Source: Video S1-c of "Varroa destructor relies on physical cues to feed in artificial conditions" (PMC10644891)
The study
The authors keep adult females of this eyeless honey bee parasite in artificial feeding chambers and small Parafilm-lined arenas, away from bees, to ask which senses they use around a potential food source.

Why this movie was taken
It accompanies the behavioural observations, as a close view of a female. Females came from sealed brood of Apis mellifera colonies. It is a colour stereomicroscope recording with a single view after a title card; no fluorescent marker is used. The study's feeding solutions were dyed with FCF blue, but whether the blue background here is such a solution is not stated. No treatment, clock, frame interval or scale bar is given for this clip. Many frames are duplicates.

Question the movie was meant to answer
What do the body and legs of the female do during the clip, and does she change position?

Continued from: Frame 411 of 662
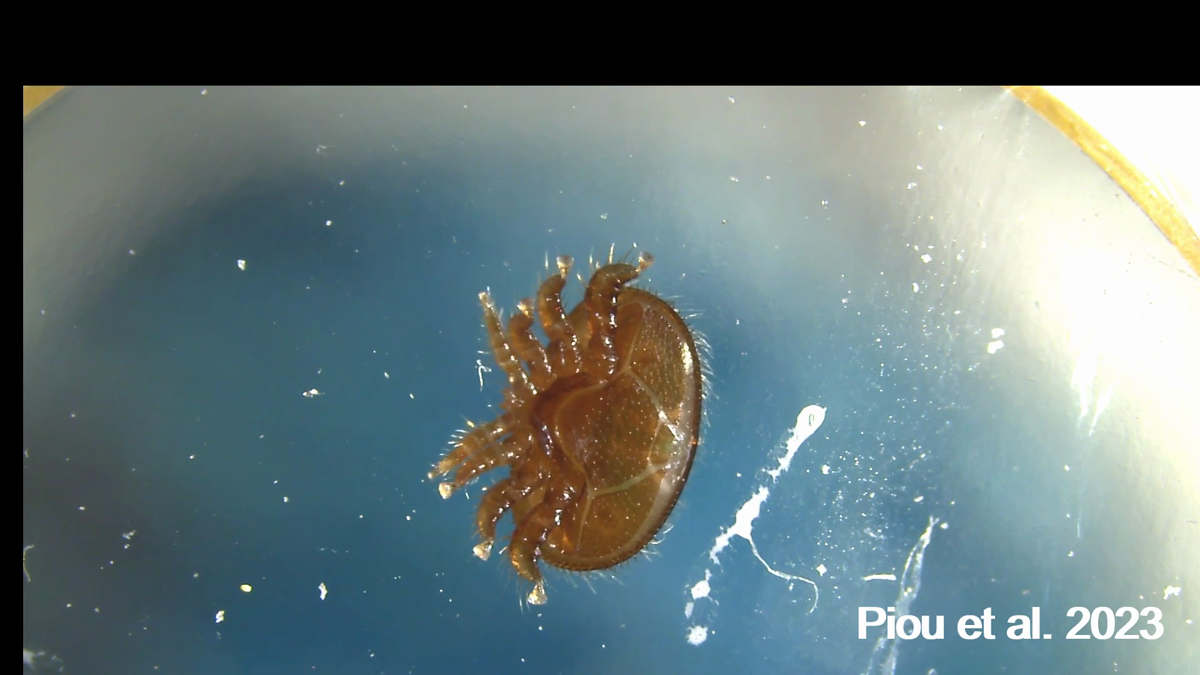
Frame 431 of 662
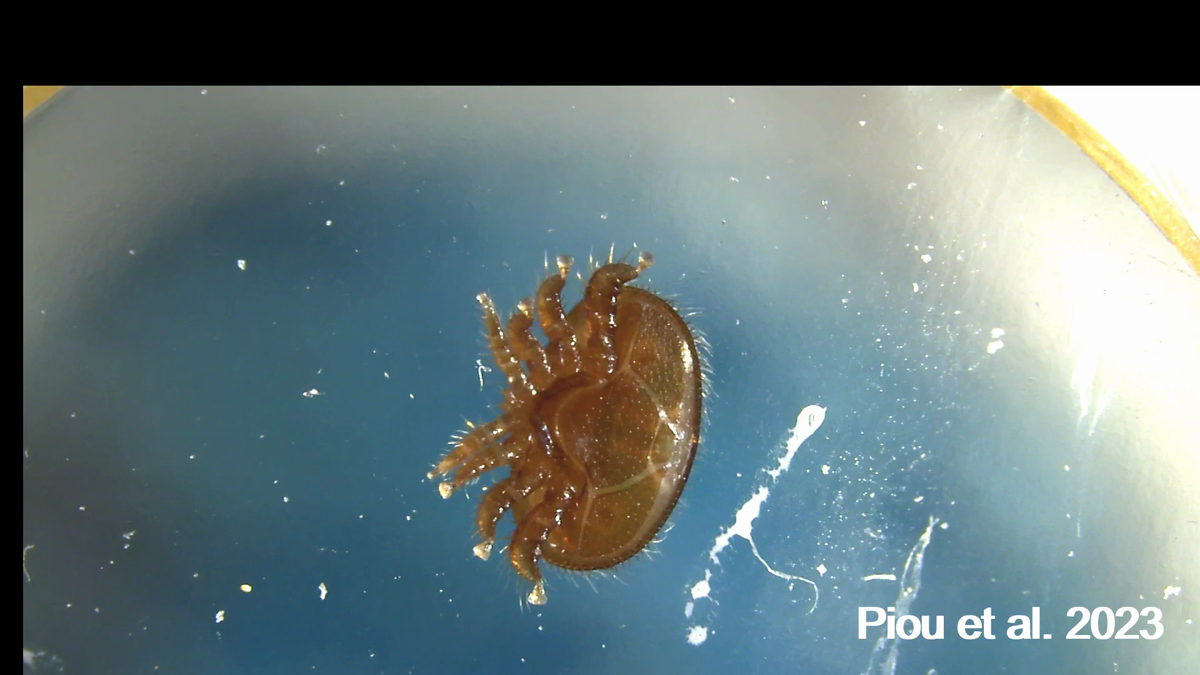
The female jolts again at the very start of this interval, and the same foreleg strokes with her body. Her shields shift by about a thirtieth of her body length and turn by more than two degrees, this time toward the opposite side from the previous large jolt. The foreleg reaches quickly toward the head end, then eases back and nearly regains its starting position, while the body recovers most of its shift within about ten frames and keeps a turn of about half a degree.

The leg looks slim and straight at its forward limit and becomes shorter and thicker as it returns, which supports bending or rolling along with the swing. A general rise in fluid pressure alone would not explain a turn in a chosen direction, so muscles probably act unequally on the two sides, with pressure straightening joints whose flexors relax.

The opposite foreleg shows only faint changes in its bristles. The walking-leg pads stay put, so she has not stepped. Jolts of variable direction that share a fast start and slow recovery fit a recurring, leg-driven pulse.

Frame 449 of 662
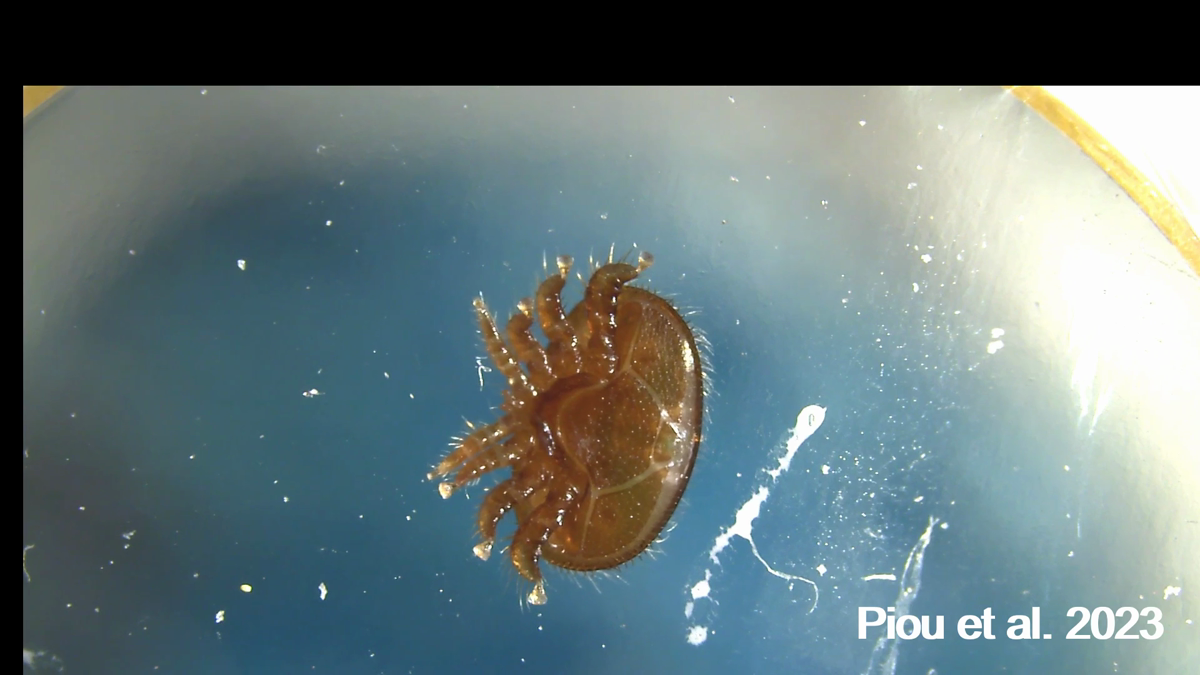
The female stays still for most of this interval, then begins another small jolt over planted feet, with her foreleg starting to move at the same moment. Only at the end do the central shield, the seam junctions and the rear margin move together, by about a hundredth of her body length, with a turn of nearly a degree. Her walking-leg pads hold their places against the fixed specks, so she has not stepped. The foreleg's tip swings slightly toward the head end, farther than the body carries it, while the opposite foreleg shows small changes in its bristles, perhaps from rolling.

This repeats the first half of the earlier out-and-back jolts, at the weak end of their range. Bending at the walking-leg joints, driven by muscles and fluid pressure, could carry the body back. The anal-shield region also changes its sheen, which fits a slight tilt, but no seam folds to show shield contraction.

The quiet stretch beforehand fits a pulse with pauses between beats. Foreleg and body again start together, although whether one drives the other is unknown.

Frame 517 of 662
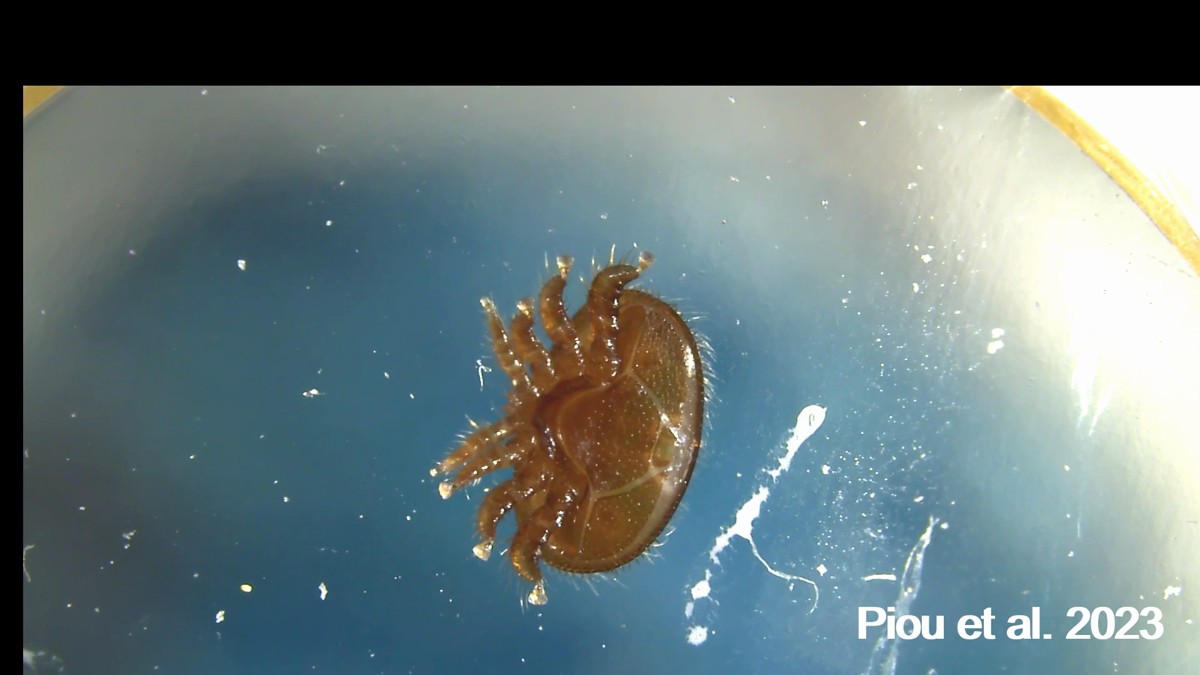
The female recovers from the small jolt, pauses for a long time, and then shifts again over anchored feet. Her shields return most of the way within about six frames, and the foreleg eases back beside its second leg with them, so that jolt was a complete out-and-back pulse. Over the rest of the pause the body creeps slowly on in the same direction. About halfway through there is a faint twitch, of a few thousandths of her body length, hardly above the background.

Only at the end does her body shift clearly, by about a fiftieth of its length, rearward and sideways. The central shield, seam junctions and rear margin move by the same amount without turning, and both foreleg tips move rearward too. Equal movement of all the shields argues against flexing between them. No intermediate position is visible, so part of this shift may be missing from the recording.

Her walking-leg pads keep their places, so she still has not stepped. The longest pause so far between clear jolts shows that the pulse is irregular.

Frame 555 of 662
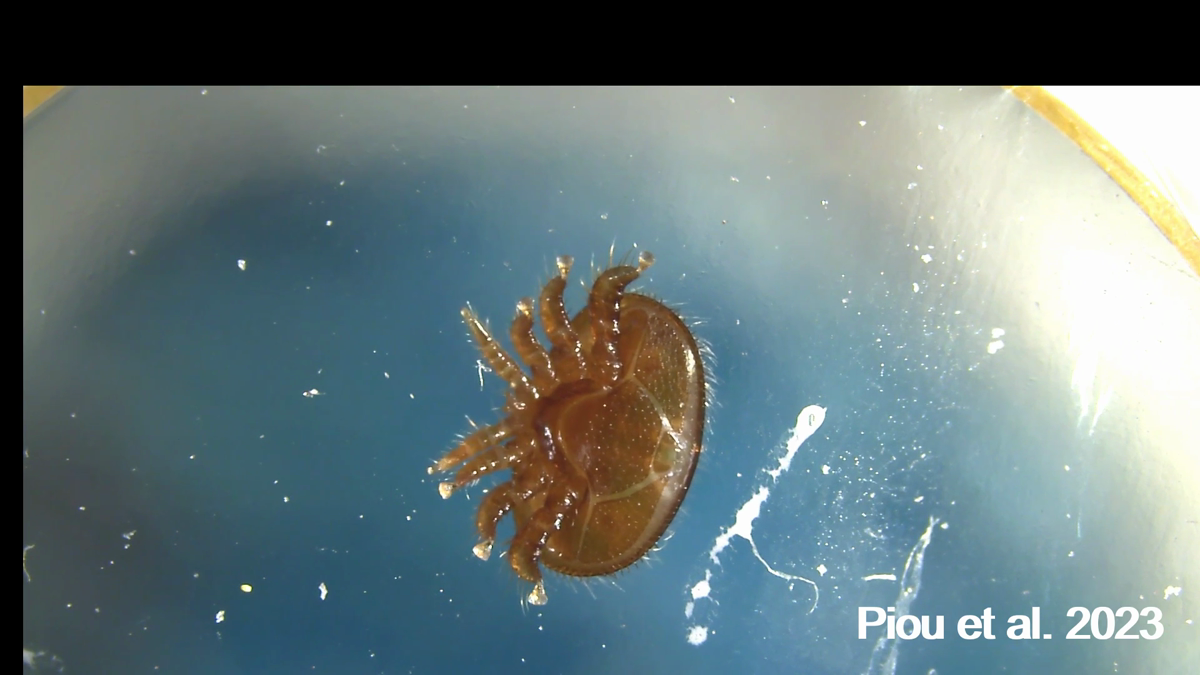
The female holds her shifted posture for most of this interval, then makes one of her larger jolts with her strongest foreleg stroke so far. Her whole body moves by more than a twenty-fifth of its length, mostly sideways, within about four frames. The foreleg that has stroked before straightens and sweeps toward the head end and midline by nearly a quarter of her body length. Both peak together and have already begun to return in the last frame, so the jolt's recovery starts here.

The leg becomes slimmer as it goes, which supports unbending, perhaps with some rolling. Muscles at the leg base probably swing it as relaxing flexors let fluid pressure straighten it. Before the jolt, the earlier offset eased back only slightly.

The walking-leg pads hold their places, so she has not stepped. Light glints differently from around the anal shield, which fits a slight tilt; no seam clearly folds. Every large foreleg stroke so far has come with a body jolt, but some jolts lack one, so coordination is likely without being obligatory. The opposite foreleg's bristles stand out and then settle, probably a small roll.

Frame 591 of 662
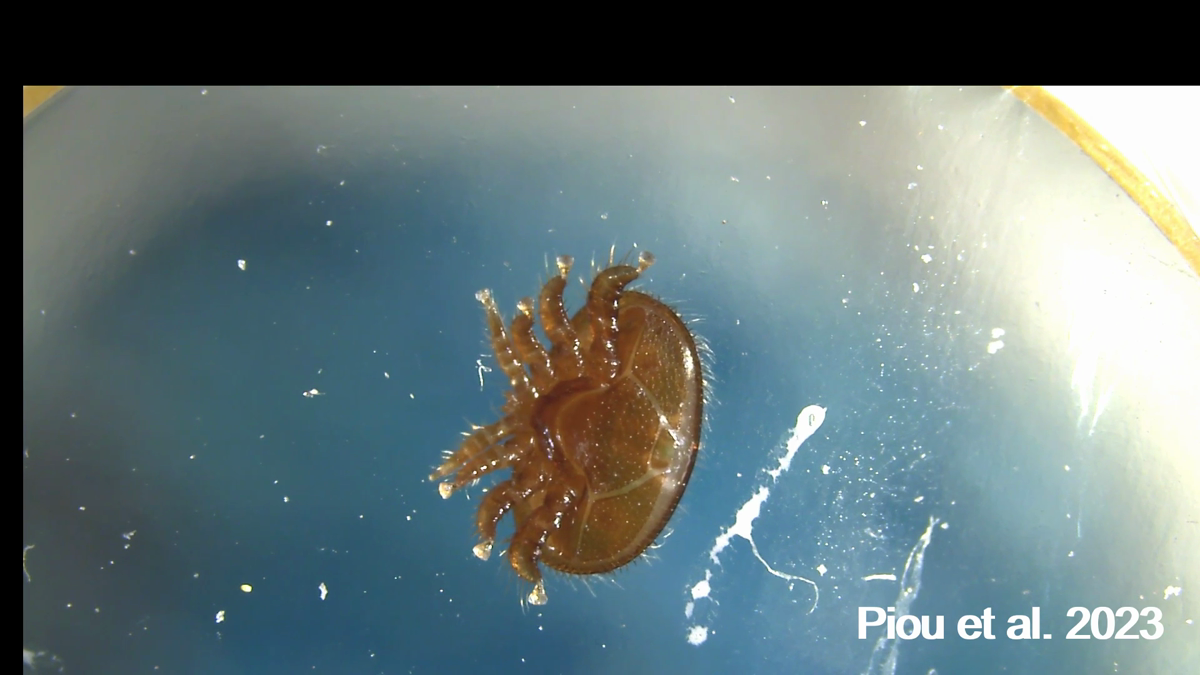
The female relaxes from her sideways jolt, drawing her foreleg back toward the second leg while her body eases back over planted feet. Most of both returns comes in the first few frames. The foreleg tip then eases further back for about twenty frames and holds, with its soft pad more exposed, so the last segments probably roll as base muscles pull the leg back and flexors bend it.

Her shields and margins move headward and sideways together, but leave about a hundredth of her body length of the sideways shift uncorrected. Small leftovers like this let her posture creep while the feet stay fixed. Light glints more strongly from the seams beside the anal shield, which fits a slight tilt from unequal walking-leg bending.

The matching time course of leg and body repeats the earlier large jolts and strengthens the case for a shared motor or fluid-pressure event. The opposite foreleg's bristles stand out, probably through a small roll. Her walking-leg pads stay anchored, so she has not stepped, and no seam clearly folds to support shield contraction.

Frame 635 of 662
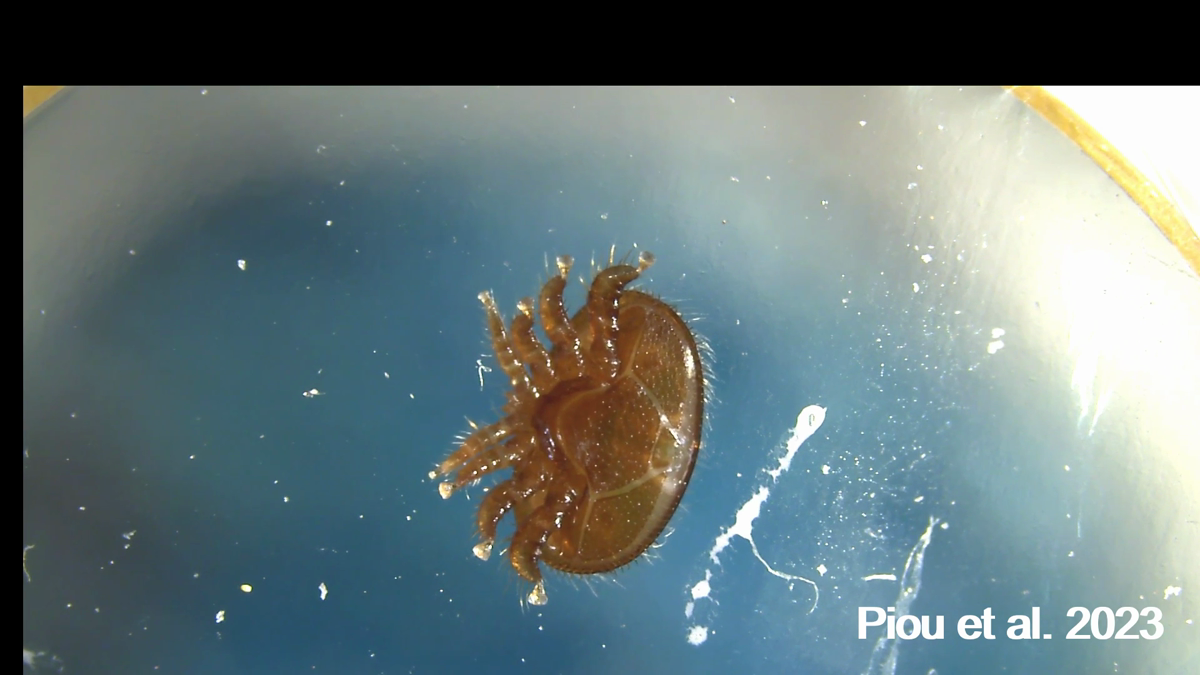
The female makes another jolt in the middle of this interval, after a long quiet phase and before settling again. Her whole body shifts rearward by a little under three hundredths of its length within about four frames, recovers most of that within about ten more, and then holds with a small offset. The central shield and margins move together, and her walking-leg pads stay anchored against the fixed specks, so she neither steps nor shows shield contraction.

The foreleg that swept strongly in earlier jolts is only carried along this time, moving hardly farther than the body does. The opposite foreleg rolls instead: its front bristles become less prominent around the jolt, then stand out again by the end while the leg barely swings. That could turn the odour pit without moving the leg far, though no stimulus shows she is sampling.

A body jolt without a foreleg sweep means that the sweep does not cause the jolt. The leg movement is more likely an optional companion, perhaps sharing the same trigger. Pauses between jolts still vary, so the pulse recurs without a steady beat.

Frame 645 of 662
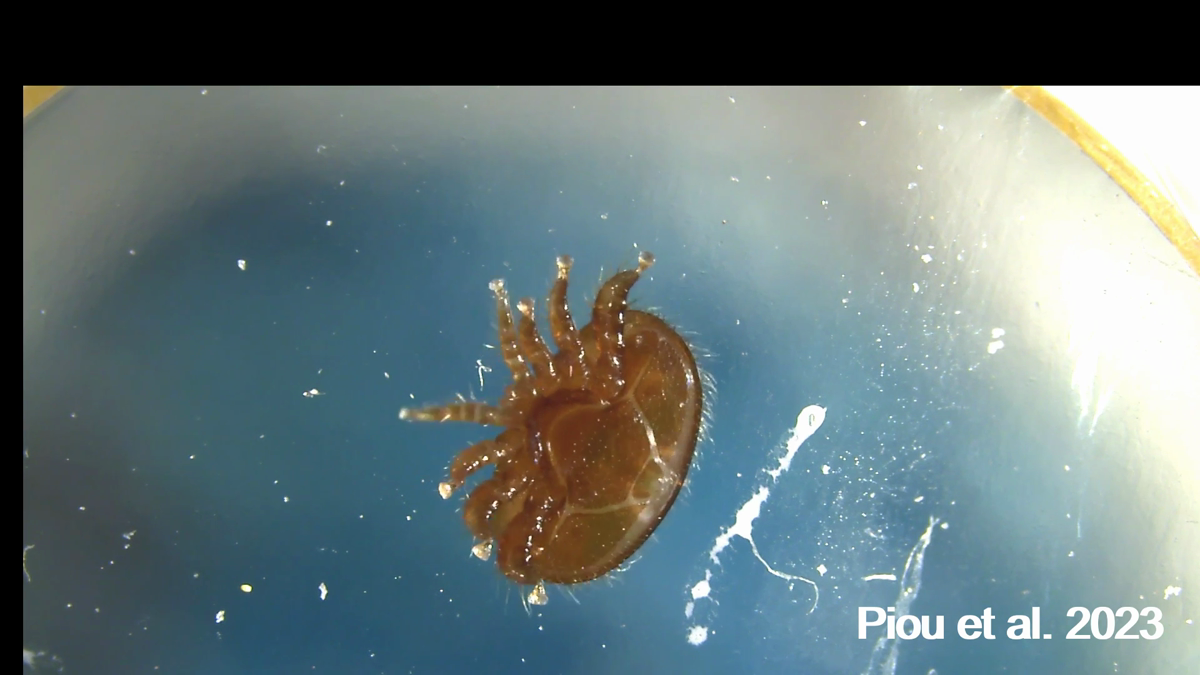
The female makes her largest movement so far: after holding still for most of the interval, she abruptly swings her body sideways and turns it over anchored feet. Her shields shift together by about a sixth of her body length, one flank moves headward, and she turns by about thirteen degrees, all between neighbouring views. The planted legs she moves away from straighten, while those on the other side bend beneath the approaching flank, and all six walking-leg pads keep their places.

Fluid pressure shared by all legs cannot alone explain these opposite changes. Probably flexors contract on one side and relax on the other, letting pressure extend those legs. The strong pad hold supports gripping.

The foreleg previously limited to small rolls and brief flicks now straightens and sweeps away from its second leg, so the forelegs can swap roles between jolts. The sudden start matches the smaller jolts and the pause before it is of similar length, so this may be a larger version of the same pulse. It could also be sensory reaching or preparation to turn, but she has not stepped. The seams shift with the shields, without clear folding.

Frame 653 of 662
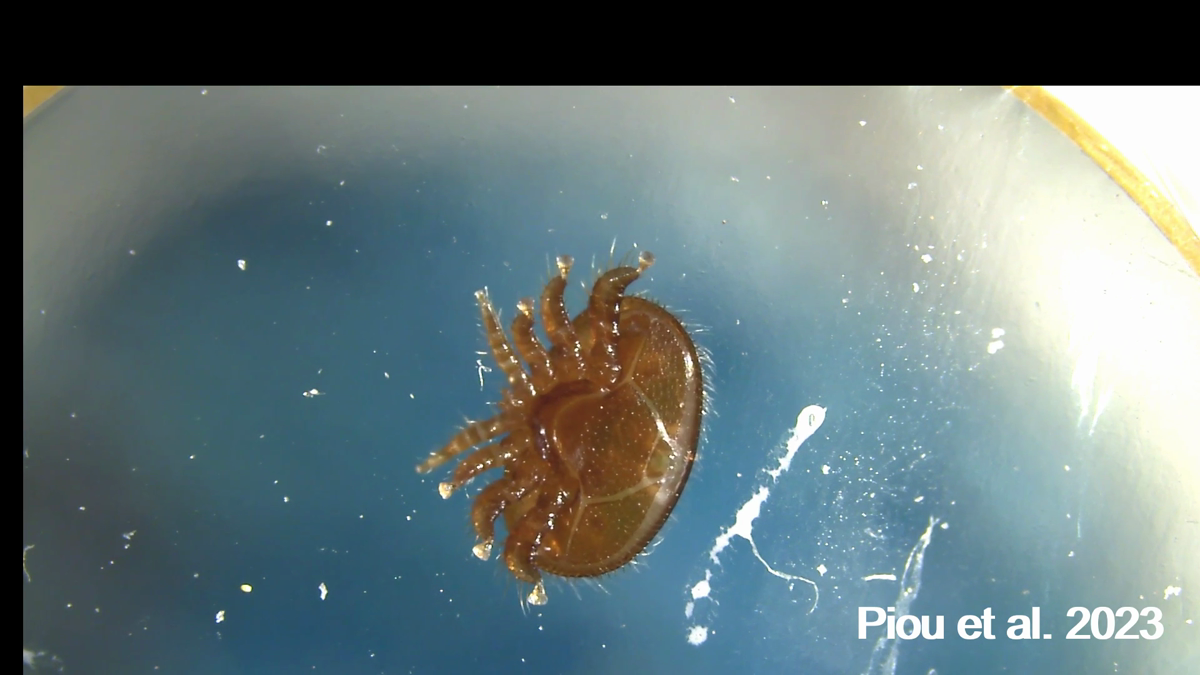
The female swings back from her large turn, rotating by about nine degrees in the opposite direction and undoing about two thirds of the shift. Nearly all of this happens in the first few frames, and she then almost holds, still turned by about four degrees from where she began. All six walking-leg pads keep their places. The legs on the side she approaches bend more, while those opposite are less folded beneath her flank, so the earlier leg pattern reverses. Probably flexors now relax on one side and take up tension on the other, while fluid pressure extends the freed joints.

The foreleg that had swept away draws back toward its second leg. The other swings toward the midline at once, looks slimmer there, and then returns most of the way. These swings exceed what the body's turn alone would give, so both forelegs are probably driven by their own muscles.

A fast start, quick reversal and lasting small offset repeat the earlier jolts on a larger scale, which weakens the idea that she was preparing to turn. The seams show no clear folding that would support shield contraction.

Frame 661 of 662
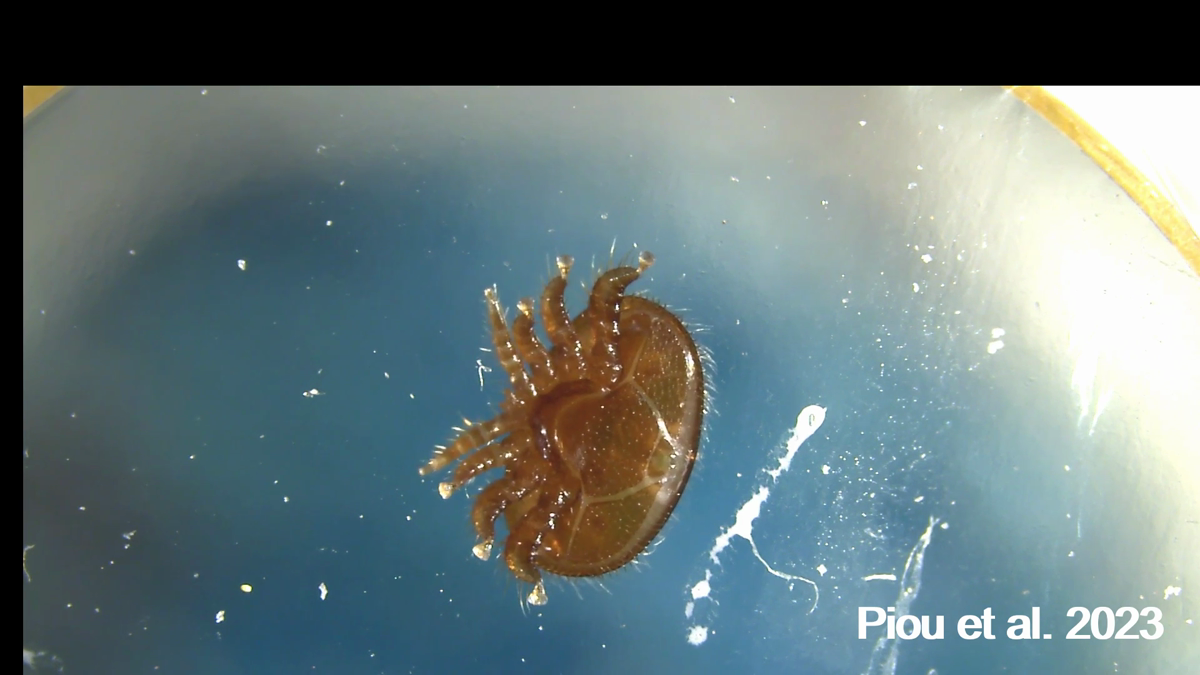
The female finishes with both forelegs drawn back toward their second legs while her body stays almost settled after the large turn. The foreleg that had just swung toward the midline makes most of its remaining return early, then eases back a little further. The other draws back less, and its front bristles stand out early and stay prominent, probably because the leg rolls. Since her shields barely move, muscles near the leg bases probably drive both adjustments. They could turn the odour pits, but sampling remains a guess.

All six walking-leg pads hold their places. Her body drifts rearward by at most about a hundredth of its length, the slow tail of the last jolt and too little to count as another.

Across the clip she grips in one spot and jolts her body eleven times, about every 43 frames on average but with gaps of 26 to 68. The jolts start fast and mostly relax slowly over planted feet, often with a foreleg sweep. This favours leg-driven rocking over visible shield flexing as the "pulsation". Its real-time rate, trigger and function remain unknown.

